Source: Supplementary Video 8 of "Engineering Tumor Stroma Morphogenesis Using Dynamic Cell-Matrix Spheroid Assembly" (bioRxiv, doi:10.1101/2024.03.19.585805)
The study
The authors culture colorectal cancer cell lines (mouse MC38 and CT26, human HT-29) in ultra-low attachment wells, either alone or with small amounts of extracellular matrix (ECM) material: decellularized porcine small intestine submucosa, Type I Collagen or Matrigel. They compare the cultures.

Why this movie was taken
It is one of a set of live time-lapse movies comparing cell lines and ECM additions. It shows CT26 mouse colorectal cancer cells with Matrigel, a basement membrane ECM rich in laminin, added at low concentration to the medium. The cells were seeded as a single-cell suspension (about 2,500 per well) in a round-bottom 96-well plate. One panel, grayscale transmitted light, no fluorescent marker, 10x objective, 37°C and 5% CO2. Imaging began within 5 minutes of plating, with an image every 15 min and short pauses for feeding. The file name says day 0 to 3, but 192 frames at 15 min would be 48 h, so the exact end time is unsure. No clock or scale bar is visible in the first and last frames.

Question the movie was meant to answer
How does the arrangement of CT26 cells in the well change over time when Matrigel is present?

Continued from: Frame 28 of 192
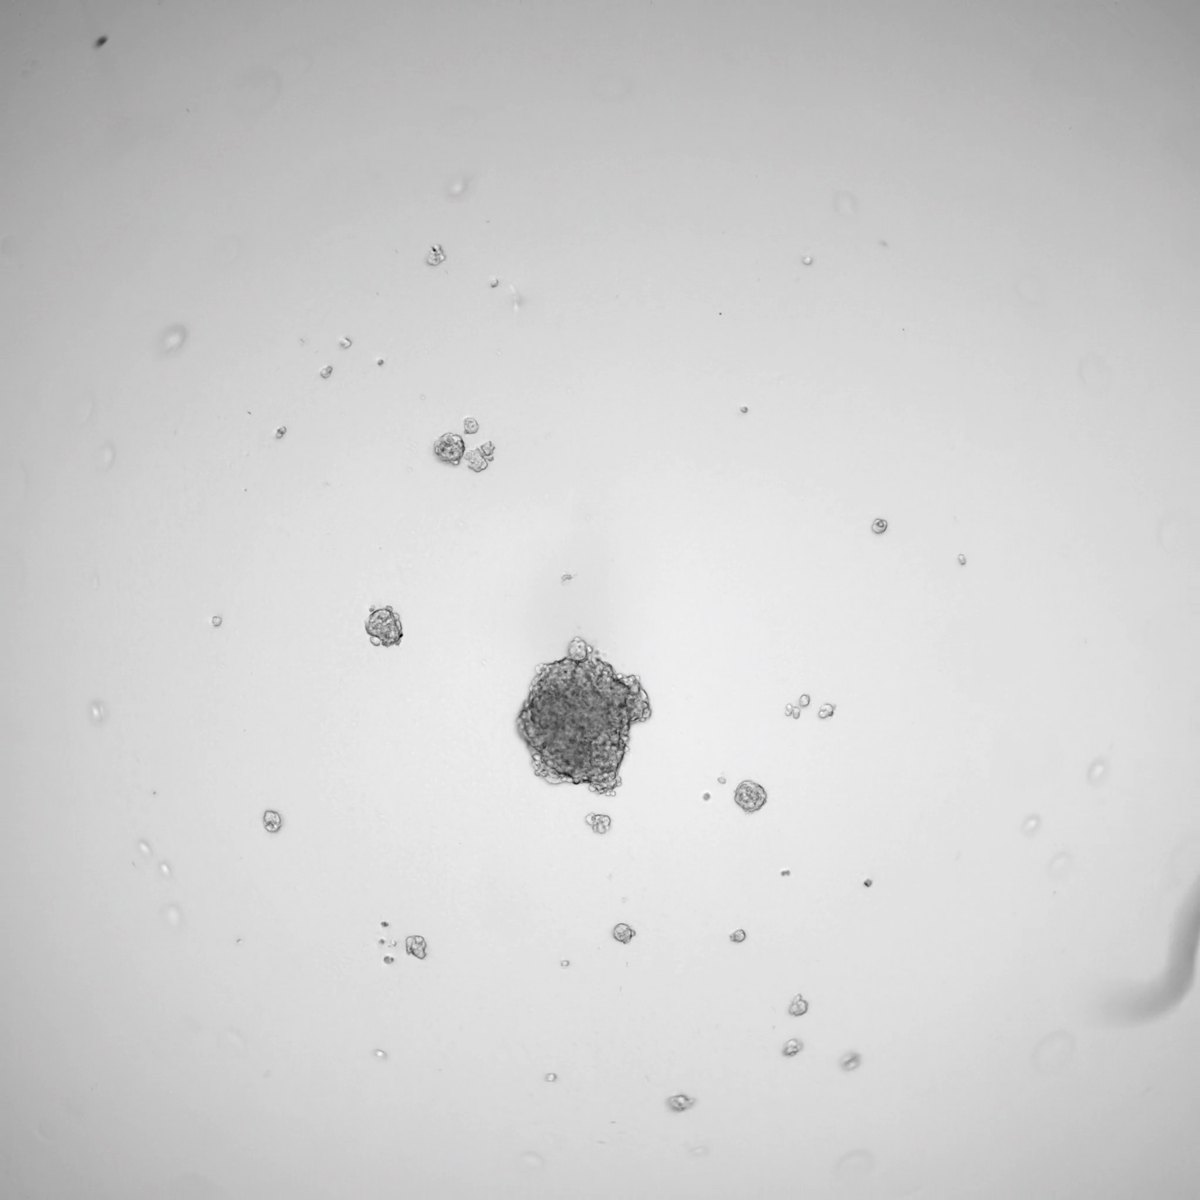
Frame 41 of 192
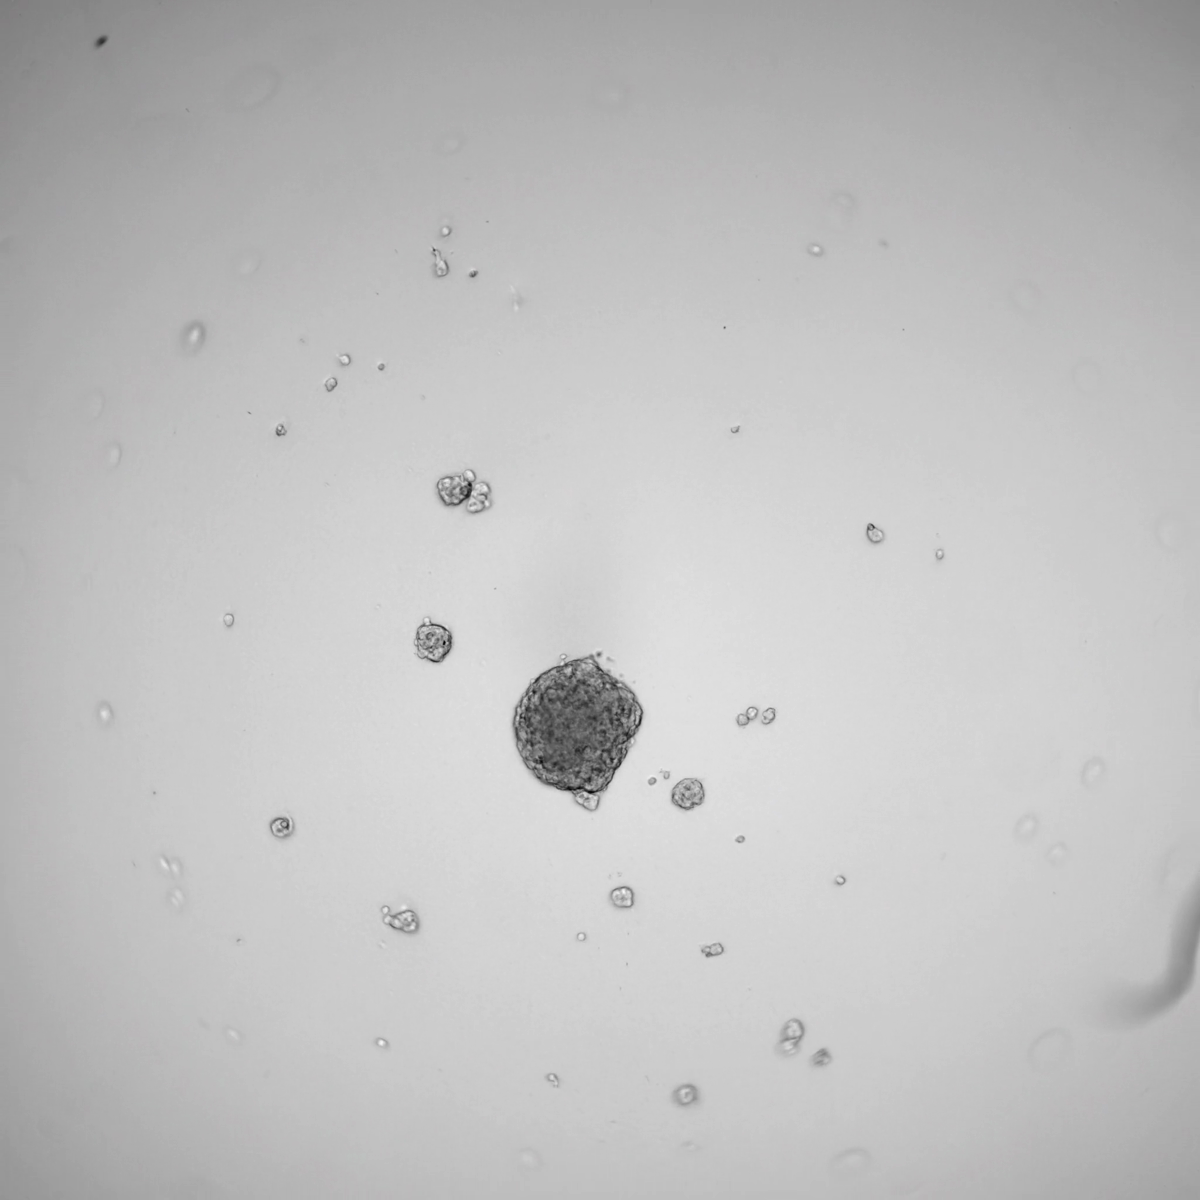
The CT26 mass becomes a nearly round, smooth-edged spheroid over about 3 hours. The side bulge is absorbed mostly in the first 2 hours, and the cluster that had just touched the top spreads into the rim, leaving only a blunt peak. Projected area changes little, so cells are probably rearranging under surface tension more than contracting the whole mass. Rim cells now flatten into a continuous border, probably by widening their contacts. The satellite below docks within about 30 minutes but remains a bump: attachment is quick, absorption slow.

Satellites on opposite sides keep converging. Those nearest move by up to half a spheroid diameter, even single cells and small bodies, while many distant ones barely move. Sliding down a steepening bowl should not favour nearby cells, so this weakens gravity and favours pull through unseen matrix, though local flow could do the same. Small groups also join elsewhere, and the upper-left clusters touch but stay lobed.

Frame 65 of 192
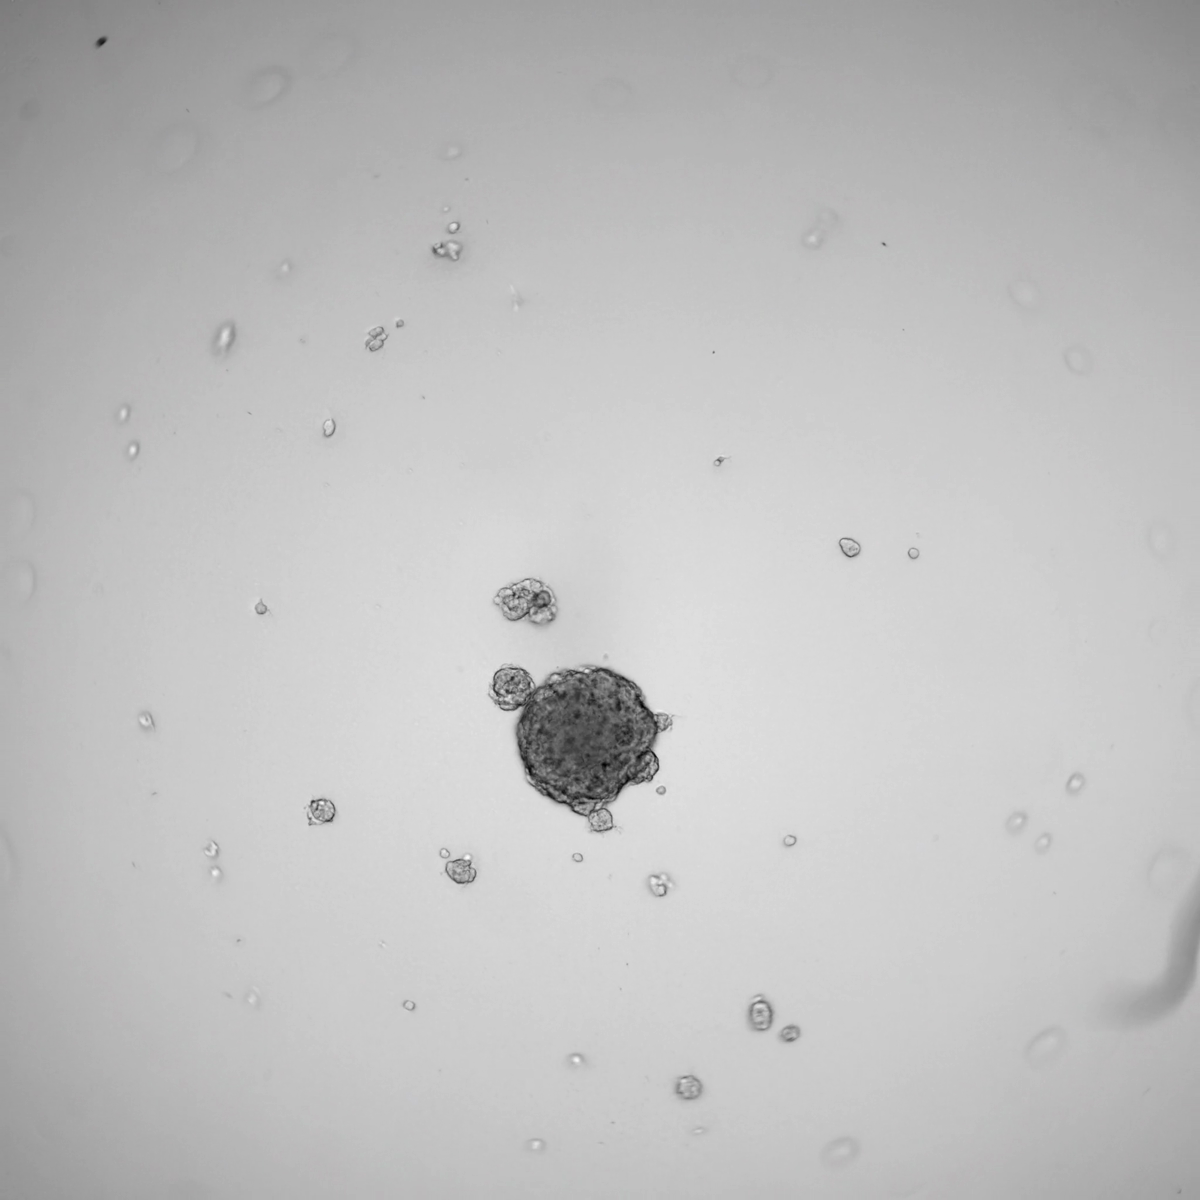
The CT26 spheroid now grows while it collects neighbours, and it binds them faster than it can absorb them. Over six hours the top peak smooths away and four satellites reach its edge: one at the lower right after about two hours, a tightened few-cell group and one below by about five, and the left one last. The lower-right cluster remains visible four hours after contact, though partly embedded. Rapid adhesion followed by slow neighbour exchange probably explains this: each cluster's own cortical tension and cell contacts must loosen before it spreads into the rim. The body itself widens by about a tenth and darkens. The arriving clusters still lie mostly outside it, and flattening should make it paler, so proliferation is probable, though no divisions are resolved.

Some satellites now reach outward. A lone cell to the left carries a fine stalk for hours, then a second, thinner process toward the spheroid, and the right-hand group has a spike after docking. These could be protrusions gripping unseen Matrigel, or trailing strands.

My earlier argument against gravity now looks too strong: distant left-side satellites also move inward, and the upper cluster travels farther than the nearer left one. Sliding, matrix-mediated pull and flow all remain possible. An upper-left pair joins while moving no closer to the spheroid, so local attraction or drift persists.

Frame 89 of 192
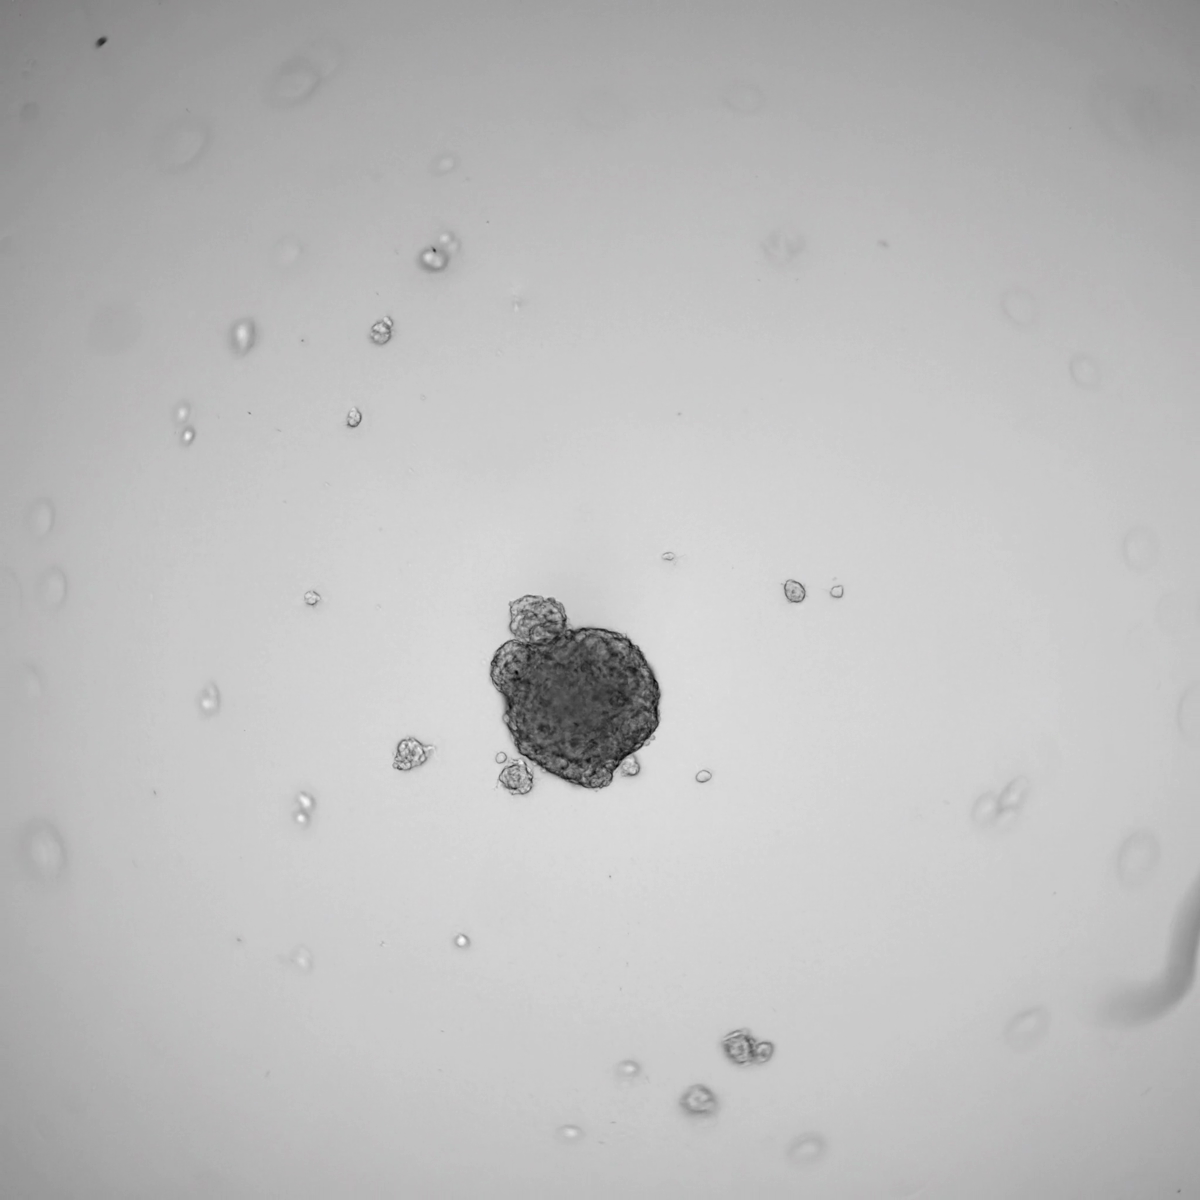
The CT26 spheroid absorbs its earlier partners while docking new ones. Over six hours the small clusters on its right flank sink into a smooth rim, mostly within three hours, and the left lobe exchanges its narrow neck for a broad junction, though a bulge remains. The upper cluster touches at about three hours, then widens its contact as its own lobes merge into one rounded body. Cells probably exchange neighbours under cortical tension, so small clusters vanish faster than large ones. The spheroid widens by about 15%, which would be about half as much volume again if it stays round. The few small clusters taken in look far too small for that, so proliferation probably supplies most of it.

Most satellites converge from left, right and below, two now lying at or almost at the lower rim. The spheroid itself shifts toward the upper cluster, as mutual pulling would predict, but flow could also move it. Far below, a pair joins while moving away from the spheroid, toward neighbouring clusters. Sliding to one low point cannot explain this, so local traction, perhaps through unseen matrix, or local flow must contribute.

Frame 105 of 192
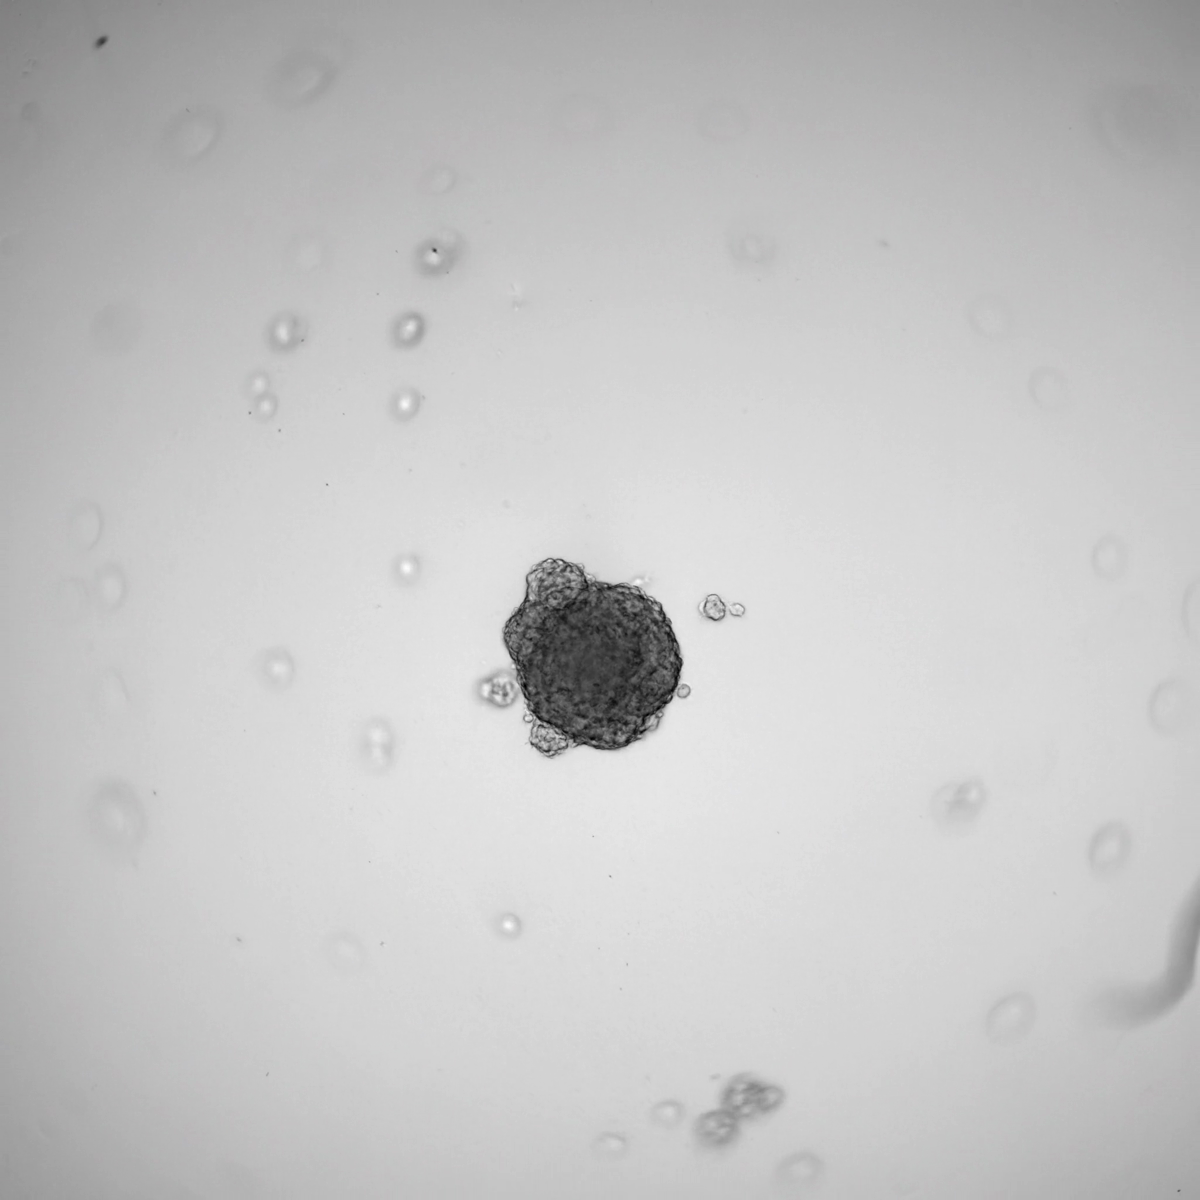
Cells in the CT26 spheroid keep absorbing docked partners while the surrounding population moves like a shared, deforming sheet. Over four hours the left lobe spreads into a shoulder, the lower bump smooths into the rim, and the upper cluster broadens its junction. The lower-left cluster now attaches firmly; a right-hand single cell and the left cluster reach the edge late, though blur makes the latter's contact uncertain.

The spheroid keeps travelling with its attached upper cluster, so pulling between those two cannot explain the shift as I suggested. Left and right satellites converge sideways, distant ones nearly as fast as many near ones, while the far-lower clusters move away and meet each other. Fixed specks hold position, excluding stage drift. Several inward-moving satellites also leave focus while specks stay sharp, suggesting a height change that simple sliding explains poorly. Such neighbour-coordinated movement fits cells contracting a thin, unseen Matrigel network with more than one gathering point; slow flow remains possible.

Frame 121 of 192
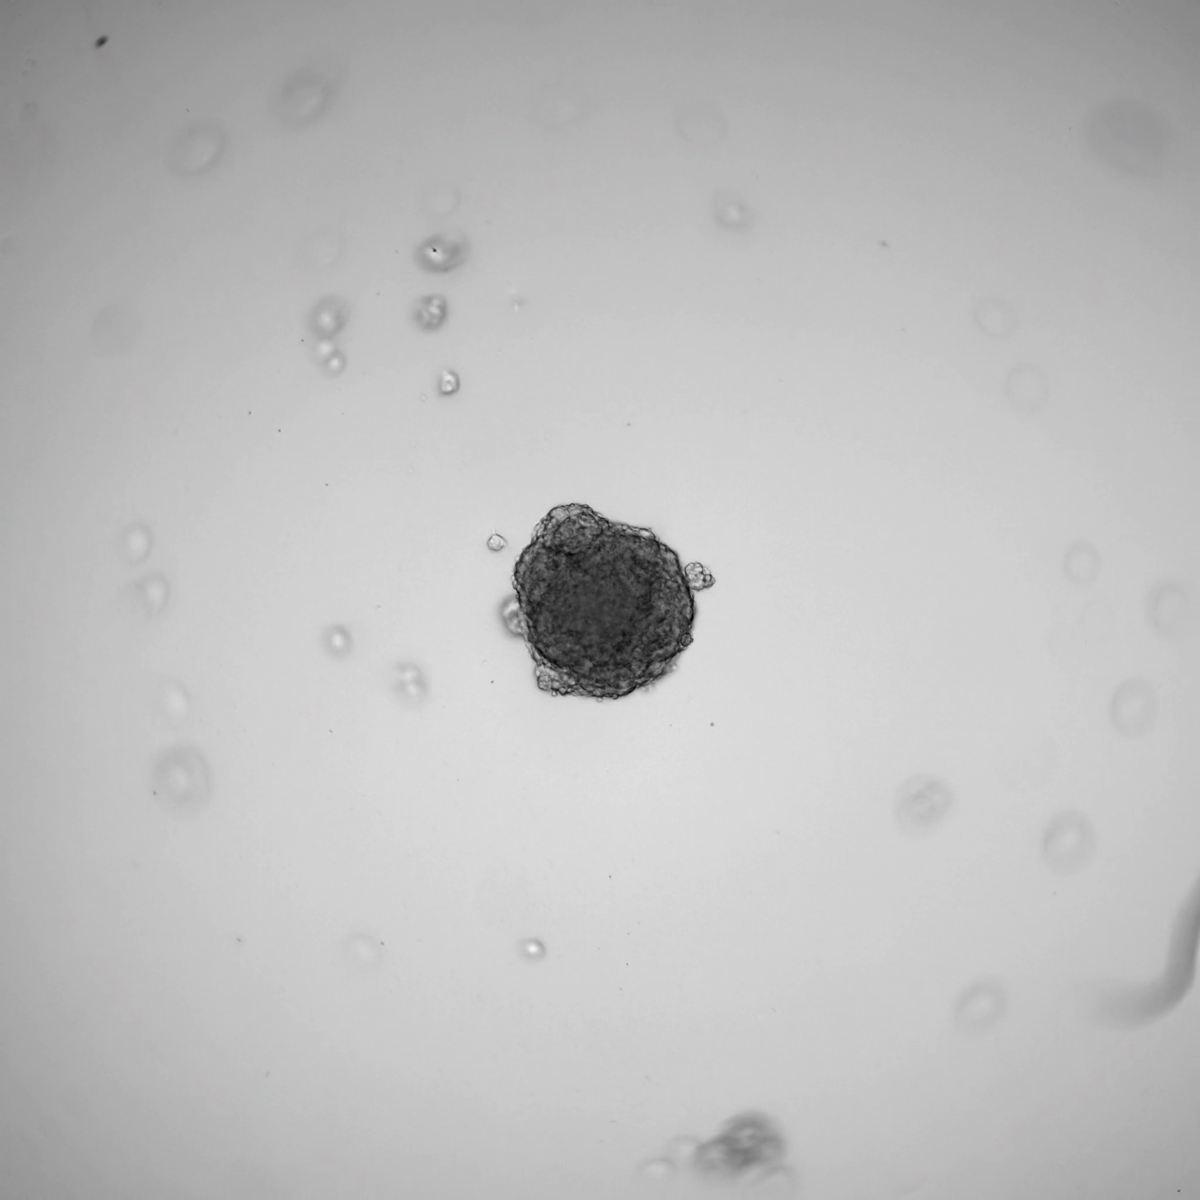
The CT26 spheroid keeps smoothing its surface while carrying its docked partners along. Over four hours the upper cluster's side notches fill, turning a lobe into a broad shoulder, and the lower-left cluster and a right-hand single cell sink into the rim. Cells there probably keep widening their contacts and exchanging neighbours. The right-hand pair docks after about three hours, already drawn into one tight group. The left cluster moves with the spheroid, supporting attachment, though its blurred overlap suggests it sits at another height.

The spheroid travels about a third of its diameter toward the upper satellites. Side satellites still converge, while the far-lower clusters draw together and recede. One small upper cluster barely moves beside a fixed speck as its neighbours approach, perhaps marking an anchor or a second gathering point. An unseen matrix sheet contracting sideways fits, but so does slow circulating flow. The nearest left satellite sharpens as it approaches, so losing focus is not general and my height-change argument weakens. No cells visibly invade outward.

